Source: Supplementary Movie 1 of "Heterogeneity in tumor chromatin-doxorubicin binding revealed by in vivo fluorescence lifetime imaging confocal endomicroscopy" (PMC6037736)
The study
The authors put a 2.6 mm fibre-optic probe against tumours in the opened peritoneal cavity of anaesthetised nude mice, and use fluorescence lifetime to measure doxorubicin binding to chromatin. The tumours grow from injected human ovarian cancer cells (IGROV-1) expressing histone H1-EGFP, which marks nuclei.

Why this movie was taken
It illustrates how raw photon-counting frames are aligned and accumulated before lifetime analysis. Left: alignment quality of the current frame (normalised cross-correlation, 1 = perfect) against time in seconds, with a red dashed line, presumably the cut-off for keeping frames. Middle: current raw frame; the green box is the alignment template. Right: accumulated image, with the number of frames in its title. Grey shows photon counts, not lifetime; the colour bars differ. Frames were acquired at 8.5 Hz; the time axis runs to about 13 s. The probe's field of view is about 240 µm; no scale bar. The organ and whether the mouse received doxorubicin are not stated.

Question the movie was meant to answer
How does alignment quality vary during the recording, and how does the accumulated image compare with single frames?

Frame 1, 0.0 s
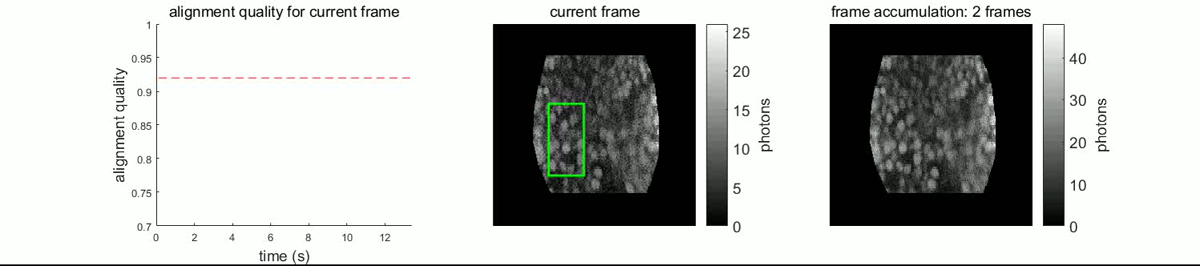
The tissue is a living human ovarian tumour (IGROV-1) in the opened abdomen of an anaesthetised mouse. Its cancer cells carry EGFP on histone H1, a linker histone that binds nucleosomes and the DNA between them, so the signal marks tumour chromatin. Cytoplasm, matrix and the mouse's own vessels and stromal cells are unlabelled and should appear dark. Doxorubicin intercalates into DNA; in the wider study, its binding close to H1-EGFP probably quenches the EGFP by energy transfer and shortens its lifetime. These grey levels are only photon counts, so they cannot show whether drug is present.

The host's breathing, heartbeat and gut movements can shift the tumour under the probe or push it out of the focal plane. The recording tests how often the same nuclei return to the same place.

At the start, the tumour presents many separate nuclei, roughly 12 µm across if the field is about 240 µm wide, with dark surroundings that fit unlabelled cytoplasm and stroma. Nuclei look about 1.6 times longer in one direction, but the probe's field outline is stretched by much the same factor, so they are probably round; distances in these notes allow for that stretch. Nuclei inside and near the template are distinct, while other regions look hazy, probably because nuclei there lie out of focus. Only two frames are summed, so photon noise still hides chromatin texture, and no alignment value is plotted yet, so tissue motion cannot be judged.

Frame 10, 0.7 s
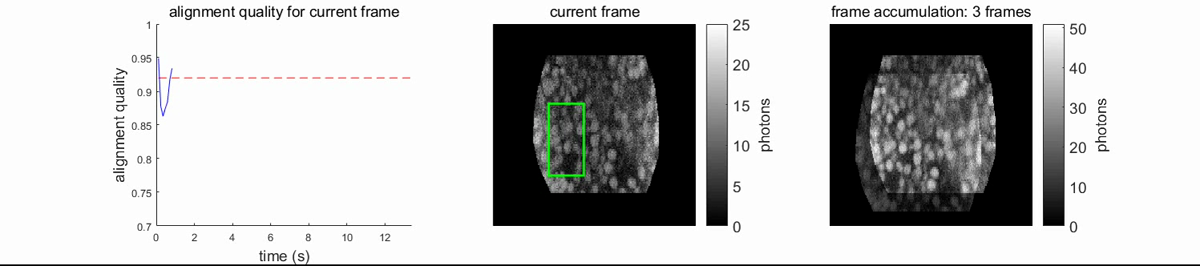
The tumour is pushed abruptly across the probe, turns round within about 0.2 s and is already sliding back, probably because a breath moves the abdominal wall and organs, though gut movement or slip of the probe could do the same. At about 0.1 s the nuclei are drawn into nearly sideways streaks. At 0.2 s nuclei scanned first are recognisable, while those scanned later streak with the opposite slant, so the tissue reverses during that scan. The long curved streaks at about 0.3 s keep the reversed slant and therefore belong to the return. By 0.4 s separate, slanted nuclei reappear as the tissue slows.

The same nuclei are about 50 µm from their starting place at 0.6 s and about 35 µm, some three nuclear diameters, at 0.7 s. Alignment falls to about 0.86, then climbs to about 0.93, above the dashed line, and only then is a third frame added, shifted back into register. This is bulk displacement: cancer cells cannot crawl that far in under a second. The matched nuclei look brighter because photons are summed, not because they hold more H1-EGFP.

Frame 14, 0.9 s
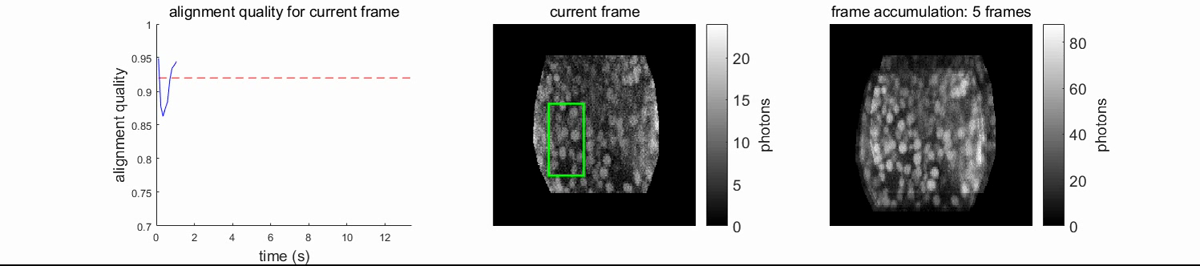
The tumour goes on sliding back toward its starting position, more slowly than just after the push. The same nuclei move together, about a nuclear diameter in total, and the shift needed to register them falls from roughly 35 to 23 µm. Their spacing is kept and they stay distinct, which suggests the tissue slides as one sheet with little change of depth. This is slow enough for each nucleus to be scanned without streaking, so alignment rises to about 0.94 and two more frames are added. The slow return probably reflects elastic recoil of tissue after a breath or gut contraction; probe slip remains possible.

With five frames summed, nuclei in the shared area stand out better from the unlabelled gaps as random photon noise averages down. The brighter bands along the sides come partly from stacking displaced field edges, and five frames are too few to tell how much of them is bright nuclei.

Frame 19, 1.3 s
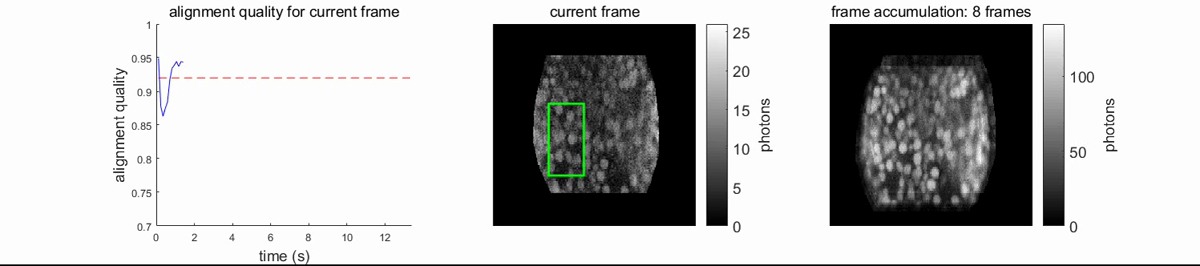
The tumour has entered a quieter phase: its nuclei keep their neighbours and spacing and shift back by only about half a nuclear diameter in total. The backward drift is therefore fading, and the tissue still sits about 16 µm from its starting place. This fits elastic tissue easing to rest, probably in the pause between breaths. In other mice under isoflurane, breaths are snatched, lasting about 0.2 s, with longer still periods between them (PMC6154312), but one sweep cannot establish a rhythm here.

Alignment holds at about 0.94, and its small dip and recovery are no larger than expected from photon noise, so they need not reflect a heartbeat. All three new frames are kept. With eight frames summed, nuclei in the shared area have smoother outlines against unlabelled cytoplasm and stroma, showing that the same focal plane is being sampled. The peak count rises from roughly 90 to 135 in step with frame number, so there is no sign that H1-EGFP itself has changed.

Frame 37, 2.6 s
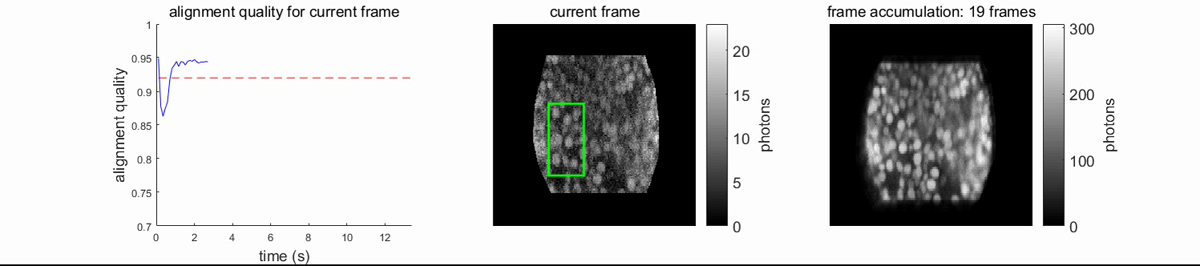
The tumour is calm but not fully at rest: its nuclei keep their pattern and creep back together by about 8 µm, two-thirds of a nuclear diameter, ending about 8 µm from their starting place. The creep slows throughout, so the elastic recoil outlasts the push by more than two seconds. Alignment sits near 0.945 and all 11 new frames are kept.

A mouse heart should beat several times in this period, yet the creep is smooth to about 1 µm, so the pulse is probably damped here or too small to resolve at 8.5 Hz.

No second sweep has come about 2.5 s after the first. If that sweep was a breath, breathing is slower than the 30–60 per minute typical of mice under isoflurane (PMC6154312), as under deep anaesthesia; otherwise a gut contraction or probe slip becomes more likely.

With 19 frames summed, nuclei stand out clearly and dim areas between them persist, so these are real areas with few in-focus nuclei, perhaps stroma or vessels. The margin that looked like stacked field edges now resolves partly into bright nuclei. Peak counts still rise roughly in proportion to frame number, from about 135 to 305, giving no sign of marked bleaching.

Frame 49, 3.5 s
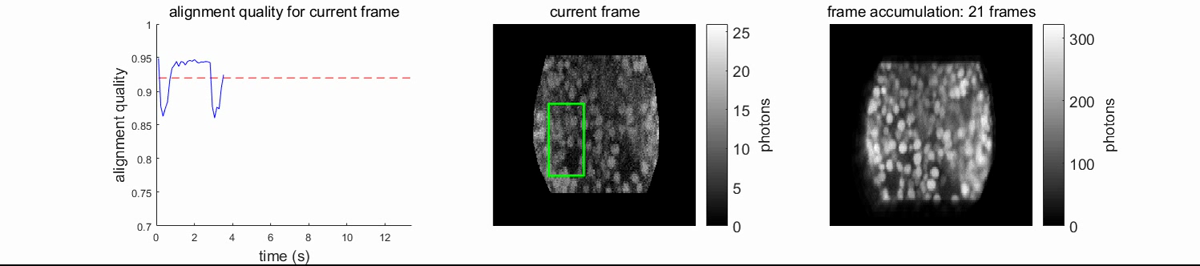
The tumour is swept across the probe a second time, about 2.7 s after the first, which strengthens the case for breathing, at roughly 22 breaths per minute. That is slow but plausible under deep anaesthesia, though one interval does not prove a rhythm. The onset is abrupt: at 2.8–2.9 s nuclei scanned early in the frame are still sharp in their resting places, while those scanned later are streaked sideways.

By 3.0 s few nuclei can be recognised; fast motion explains part of this, but the resting pattern is also gone, so tissue from outside the resting field, or from another depth, is probably under the probe. From 3.1 s the streaks slant the opposite way and then shorten, so the push has lasted only about 0.2 s and the tissue is already returning, fast at first. Separate nuclei reappear at 3.3 s about 60 µm from their starting place and slide back a further 15–20 µm by 3.5 s.

Recognisable groups of nuclei keep their spacing, so the same cell layer has come back into focus. Alignment falls to 0.86 and recovers to the cut-off, when frame 21 is added; the sweep itself contributes nothing.

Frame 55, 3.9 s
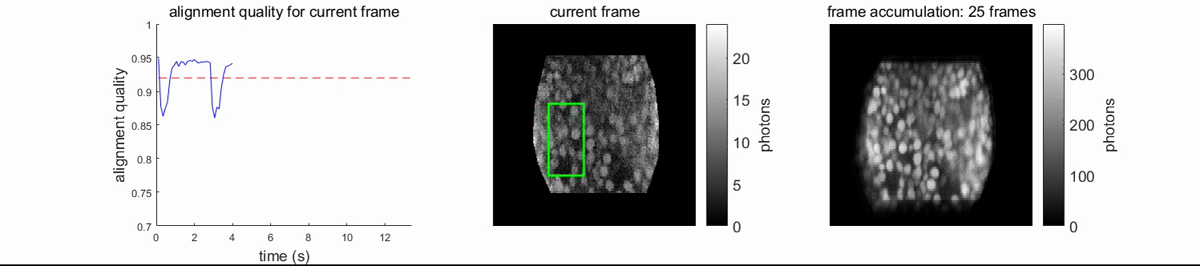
The tumour is still recoiling from the second sweep, but ever more slowly. Recognisable nuclei move back together by roughly 20 µm in all, with steps between frames shrinking from about 10 to 2–3 µm. This slowing fits stretched tissue relaxing against viscous drag or friction, probably after a breath. The tissue is now about 25 µm from its starting place, two nuclear diameters, and still some 16 µm short of where it came to rest after the first sweep. Its return along the same path favours a repeated, reversible push, though gut movement is not excluded and it is too early to say that the return will be complete.

The nuclei keep their spacing, and those in and beside the template become clearer, mainly because the original distinct nuclei slide back under it and replace a hazier group. A small return in depth may also contribute. Alignment rises from about 0.92 to 0.94, near its earlier plateau, and all four new frames are kept, bringing the sum to 25.

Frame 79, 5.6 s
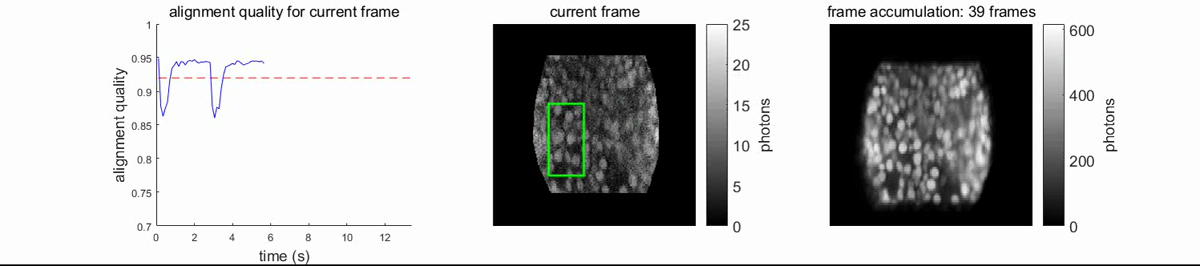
The tumour eases toward rest for a second time. Its nuclei keep their neighbours and spacing and creep back by about 10 µm, just under a nuclear diameter, so the recoil is nearly over and the tissue has probably reached the pause between breaths. It rests about 14 µm from its starting place, against about 8 µm at the end of the first rest, so the return is not quite complete; unfinished recoil or a small slip of the probe could explain that. Alignment still holds near 0.94–0.945, matching the first plateau, and all 14 new frames are kept, so the same cell layer is in focus.

If the sweeps are breaths about 2.7 s apart, the next is due about now. The nuclei are still separate and unstreaked, so it has not yet begun.

With 39 frames summed, nuclei near the template are crisp, while many across the opposite side stay hazy and crowded. They are hazy in single frames too, so they probably lie at a different depth, although slight tissue deformation could add blur far from the template. Peak counts rise from about 380 to 615, roughly in proportion to frame number, again giving no sign of marked bleaching.

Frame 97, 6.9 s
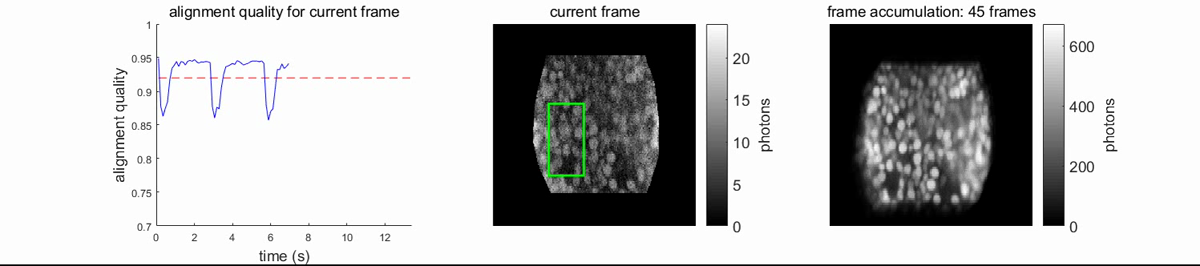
The tumour is swept across the probe a third time, close to when the earlier spacing predicted. The three alignment minima, at about 0.3, 3.1 and 5.9 s, are now roughly 2.8 s apart, a rhythm near 21 per minute. Such regularity, with the same fast push and slow return, favours breathing and makes chance probe slip an unlikely cause of the sweeps; a rhythmic gut contraction could still keep similar time.

At 5.9 s the streaks curve round within one scan as the tissue turns back, and the pattern then under the probe resembles the one at 3.0 s far more than the resting pattern. Each push therefore seems to reach much the same distant place. The streaks at 6.0–6.1 s slant the opposite way and shorten as the tissue returns. By 6.3 s nuclei are separate again, about 50 µm from their last resting place. They then recoil together to within about 17 µm of it, covering less distance each 0.2 s, as expected of elastic tissue slowed by drag.

Alignment falls to about 0.86, then recovers to 0.94, and six frames are added. The peak count rises less than proportionately, but single frames stay as bright, so imperfect overlap or focus is likelier than bleaching.

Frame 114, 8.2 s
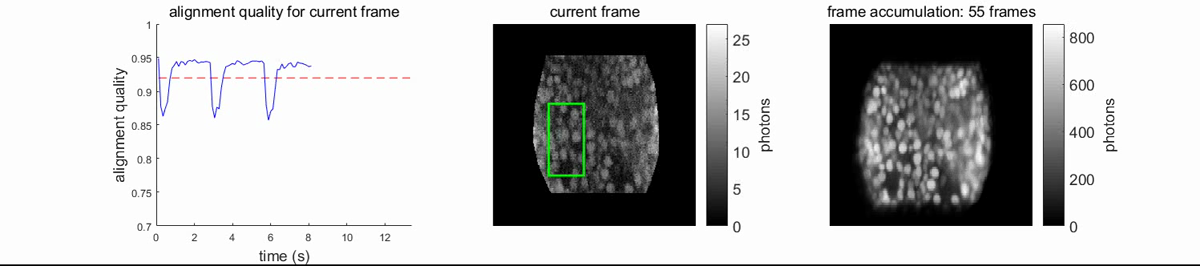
The tumour eases toward rest for a third time. Its nuclei stay separate, keep their neighbours and creep back by about 7 µm, little more than half a nuclear diameter, so the recoil has largely run out and the tissue is probably in the pause between breaths. If the roughly 2.8 s rhythm holds, the next sweep is due at about 8.6 s; the nuclei are still unstreaked, so it has not begun.

Alignment stays near 0.94, and all ten new frames are kept. It sits slightly below the two earlier plateaus, and the tissue does lie farther out: about 23 µm from its starting place, against 14 and 8 µm late in the earlier rests. Each return is stopping shorter than the one before, so recoil is incomplete, or the probe slips a little each cycle, and a larger offset matches the template slightly less well.

The summed peak climbs from about 670 to 855, around 18 counts per added frame against about 9 during the last recoil. Bleached H1-EGFP would not recover like this, which supports poor overlap or focus as the reason for that earlier shortfall.

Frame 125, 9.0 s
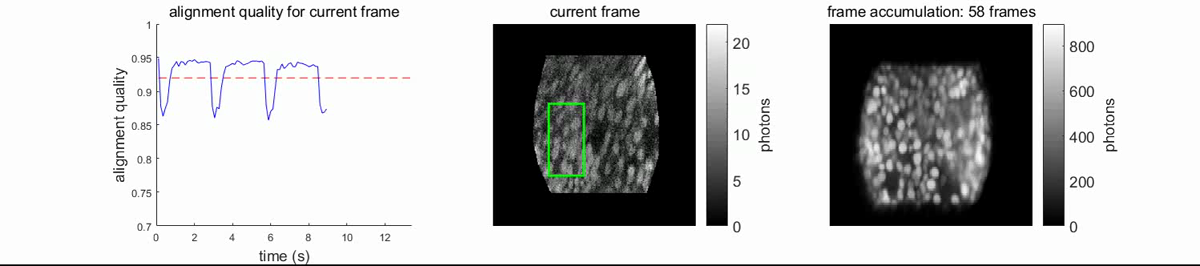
The tumour is swept across the probe a fourth time, when the rhythm predicted it. Nuclei keep their resting places until 8.5 s. At 8.6–8.7 s those scanned first are still recognisable, but those scanned later are drawn into almost purely sideways streaks, so the push starts within a single frame. At 8.8 s some nuclei are briefly recognisable before the streaks curve to the opposite slant, which marks the turn: the push has lasted about 0.2 s. The long streaks at 8.9 s belong to the fast return. By 9.0 s it is slower: nuclei are separate but slanted and elongated, a distortion from scanning moving tissue rather than a change in nuclear shape.

The four sweeps are now about 2.8 s apart, each abrupt and similar in form. A short stroke followed by a long pause resembles the snatched breaths of about 0.2 s seen in other mice under isoflurane, although those usually come 30–60 times a minute (PMC6154312). This further supports slow breathing under deep anaesthesia, although without a respiratory trace rhythmic gut movement is not excluded.

Alignment falls to about 0.87. The three frames added all precede the sweep, so the sum stays at 58 while the tissue moves.

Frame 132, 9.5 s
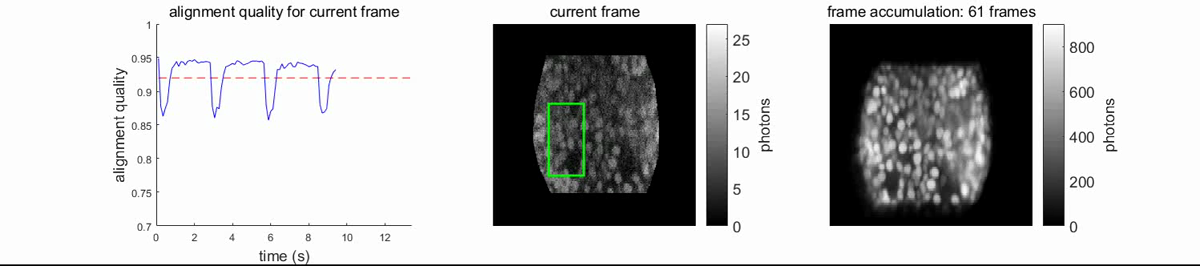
The tumour is recoiling from the fourth sweep, fast at first and then more slowly. Its nuclei are separate and no longer slanted by 9.1 s, so the tissue is now moving too slowly to distort them much during a scan. They slide back together by roughly 30 µm, about two nuclear diameters, in steps that shrink from about 15 to 5 µm. Groups beside the template and the dark gaps between them keep their arrangement. This repeats the earlier returns and fits stretched tissue relaxing against drag, probably after a breath; the recoil is not complete, and the tissue still lies about 20 µm beyond its last resting place.

Alignment is only about 0.91 at 9.1 s, so that frame is rejected although its nuclei are unstreaked. The tissue is then about 70 µm from its starting place, so the hazy nuclei under the template are a different group of cells, not the original ones gone out of focus. Alignment then rises to about 0.93, and three frames are added. The summed peak stays near 900, probably because these displaced frames overlap poorly with the brightest nuclei; as single frames are no dimmer, bleaching is unlikely.

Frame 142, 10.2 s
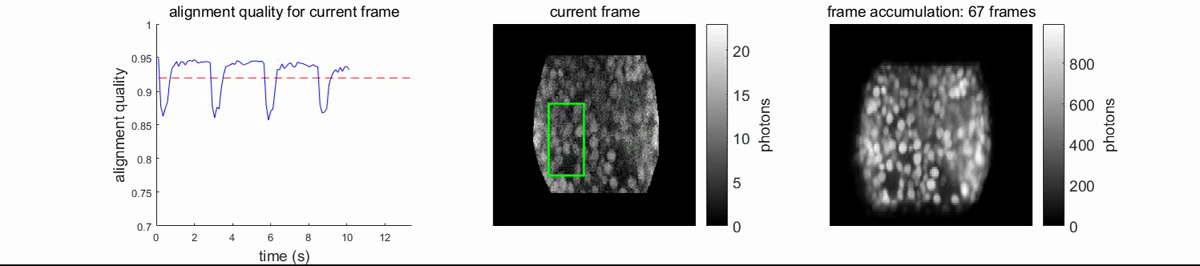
The tumour finishes most of its recoil from the fourth sweep and eases toward rest. Nuclei beside the template slide together by about one nuclear diameter, with steps between frames shrinking from about 4 µm to 1–2 µm. They keep their neighbours and spacing, and the dark, nucleus-poor gaps move with them, so the tissue shifts as one sheet. This again fits elastic tissue slowed by drag, probably entering the pause between breaths.

All six new frames are kept, but alignment only wobbles around 0.93–0.94, slightly below the earlier plateaus. The tumour still lies about 32 µm from its starting place, some 10 µm beyond where it rested before this sweep, and that offset is enough to explain the poorer match; a small change in depth could add to it.

The summed peak rises from about 900 to 990, roughly 15 counts per frame. That is faster than during the early recoil, so the bright nuclei are overlapping better again and marked bleaching remains unlikely.

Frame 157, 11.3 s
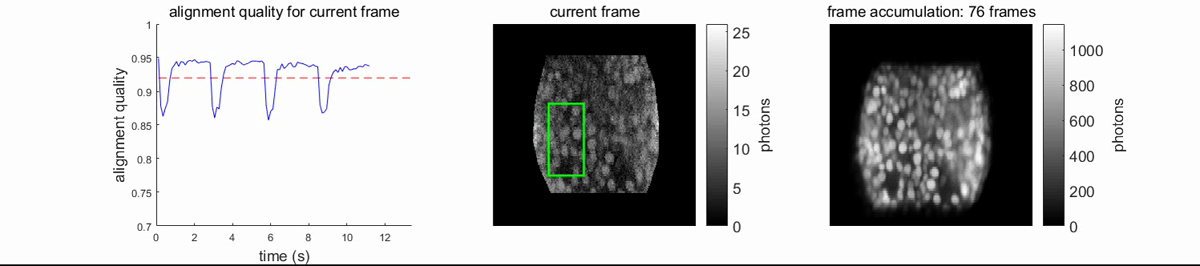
The tumour eases toward rest for a fourth time. Its nuclei keep their neighbours and creep back together by only about 5 µm, less than half a nuclear diameter, so the elastic recoil has almost run out. This is probably the pause between breaths again. The roughly 2.8 s rhythm puts the next push at about 11.4 s, and the nuclei are still unstreaked, so it has not begun.

The tissue rests about 27 µm from its starting place. The first three rests ended at about 8, 14 and 22 µm, so each cycle leaves the tumour 5–8 µm farther out. Either each recoil is cut short by the next push, or the probe slips or the tissue creeps a little every time.

Alignment climbs slowly from about 0.93 to nearly 0.94 as the tissue creeps back, and all nine new frames are kept. This gain favours incomplete return as the cause of the low values just after the sweep, since bleaching would not reverse in this way.

The summed peak rises from about 990 to 1,140, around 17 counts per frame and close to the previous resting rate, so the brightest H1-EGFP nuclei overlap well again.

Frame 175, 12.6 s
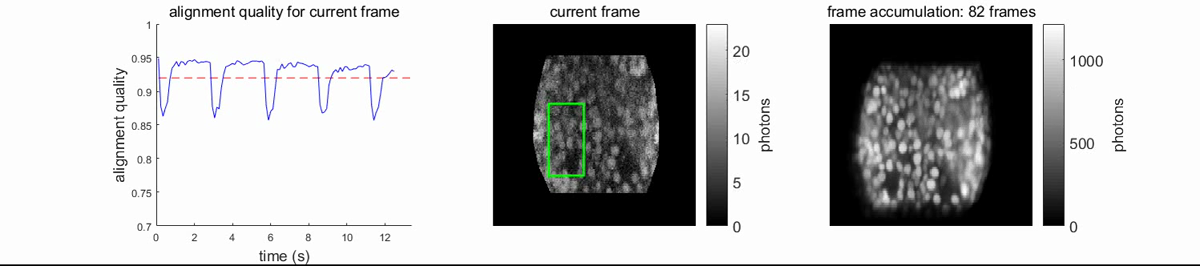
The tumour is swept across the probe a fifth time, at about 11.4 s as predicted. Five similar sweeps, each about 2.8 s apart, make slow breathing (about 21 per minute) the likeliest driver, though no respiratory trace confirms it. Contractions of the mouse small intestine come nearer 40 per minute (PMC7817771), which fits less well. At 11.5 s the tissue under the probe closely resembles that seen at 5.9 s, so the push again reaches the same distant place before turning back. Nuclei smear into long return streaks at 11.6 s, then reappear at 11.9 s about 55 µm from their last resting place. They recoil together ever more slowly, as stretched tissue does against drag, and remain about 14 µm short of that rest.

Alignment falls to about 0.86 and regains only about 0.93, more sluggishly than in the early cycles, because the recoil now starts and ends farther from the starting place. At 12.1 s the hazy nuclei under the template are again a different, displaced group of cells.

Six recoil frames are added. The sum now holds 82 of about 107 frames and shows nuclei far more clearly than any single frame, because the same cell layer keeps returning, if not quite to the same spot.

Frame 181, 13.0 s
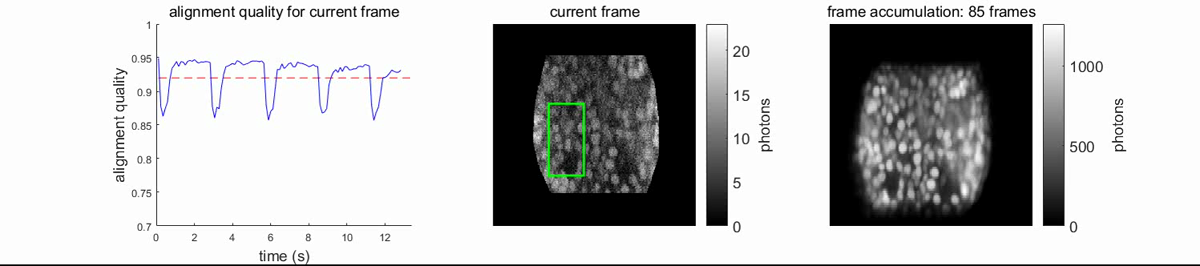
The tumour is in the slow tail of its fifth recoil, easing toward rest. Nuclei beside the template move together by only about 4 µm in total, a fraction of a nuclear diameter, keeping their neighbours and the dark gap between them. The tissue is still about 10 µm short of its previous rest and about 37 µm, three nuclear diameters, from its starting place. Its pace is slow enough that it will probably settle farther out again. If the breathing-like rhythm holds, the next push would come at about 14.2 s, after the recording ends.

Alignment stays near 0.93, against about 0.945 at the same stage of the first two cycles. Across the recording alignment follows distance from the starting place, and time adds no clear further loss, so the accumulated outward shift explains the decline without bleaching; a small change in depth could accompany it.

All three new frames are kept, making 85 of about 110. The summed peak gains about 15 counts per frame, so there is no sign of marked H1-EGFP loss. The sum resolves individual nuclei far better than single frames because slow movement dominates each cycle, but counts alone still cannot reveal doxorubicin binding.

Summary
The IGROV-1 tumour is living tissue moved by its host. H1-EGFP marks cancer-cell chromatin, so nuclei show how the tissue moves, while unlabelled cytoplasm, stroma and vessels should appear dark. Five times, starting near 0.1, 2.8, 5.7, 8.6 and 11.4 s, the tumour is pushed sideways fast enough to smear nuclei into streaks. Each push lasts only about 0.2 s; the streaks then reverse their slant as the tissue returns. The period, about 2.8 s (21 per minute), makes slow breathing under anaesthesia the likeliest cause; no respiratory trace confirms it. The same nuclei become recognisable again about 50–80 µm from their starting place, then slide back together with shrinking steps, as elastic tissue slowed by drag would. They never stop completely: each pause ends farther out, at about 8, 14, 22 and 27 µm, and the tissue is about 37 µm out when the movie ends. Neighbours are kept throughout, so cells are carried, not migrating. The accumulated peak grows from about 48 counts (2 frames) to about 1,270 (85 frames), averaging 15 per added frame but less while the tissue is displaced; mean counts per frame stay within about 2% between the first and last pauses, arguing against marked bleaching. Counts cannot reveal doxorubicin binding.

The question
The movie answers this clearly for visible quality, though not for lifetime precision. Alignment sits near 0.945 in early pauses and falls to about 0.86 in each of five sweeps, staying below the 0.92 cut-off for about 0.6 s at first and 0.75 s in the last. It recovers each time, but only to about 0.93 by 13.0 s, because it falls as distance from the starting place grows. The traces at 6.9, 9.5 and 13.0 s show this cycle. About 85 of 110 frames are kept, so each sweep costs about five. Single frames stay noisy (about 25 counts at most); the sum already separates nuclei from gaps better at 19 frames (2.6 s), and remains distinct at 85. Its edges are blurred by shifted fields, and hazy, probably out-of-focus regions are not rescued.

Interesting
First, the push is abrupt and the return slow, and at least three turning points (3.0, 5.9 and 11.5 s) bring closely similar tissue under the probe. This suggests a repeatable stroke and viscoelastic recoil of tumour and attached tissue. Snatched breaths of about 0.2 s are known in mice under isoflurane, though usually at 30–60 per minute (PMC6154312). I am fairly confident of the pattern but less so of its mechanical origin, because probe friction could shape it. Recording respiration while varying ventilation rate and probe pressure would test both.

Second, the tumour ratchets outward by 5–8 µm per cycle. Resting alignment declines with it, from about 0.945 to 0.93, and time adds no clear further loss, so bleaching is not needed to explain the decline. I am confident of the shift, not of its cause: in a long-established rhythm, unfinished recoil alone should already have levelled off, so slow probe slip, tissue creep or recent placement of the probe may contribute. Longer recordings, with depth stacks and a tracked probe tip, would separate these.

Third, nucleus-poor gaps persist and move with neighbouring nuclei, so they belong to the tissue. They could be stroma, vessels or out-of-focus tumour, and might affect drug delivery. I am confident that they persist, not of their identity. A vascular dye and depth imaging, then histology for stroma, would identify them; lifetime maps in dosed mice could relate them to drug binding.

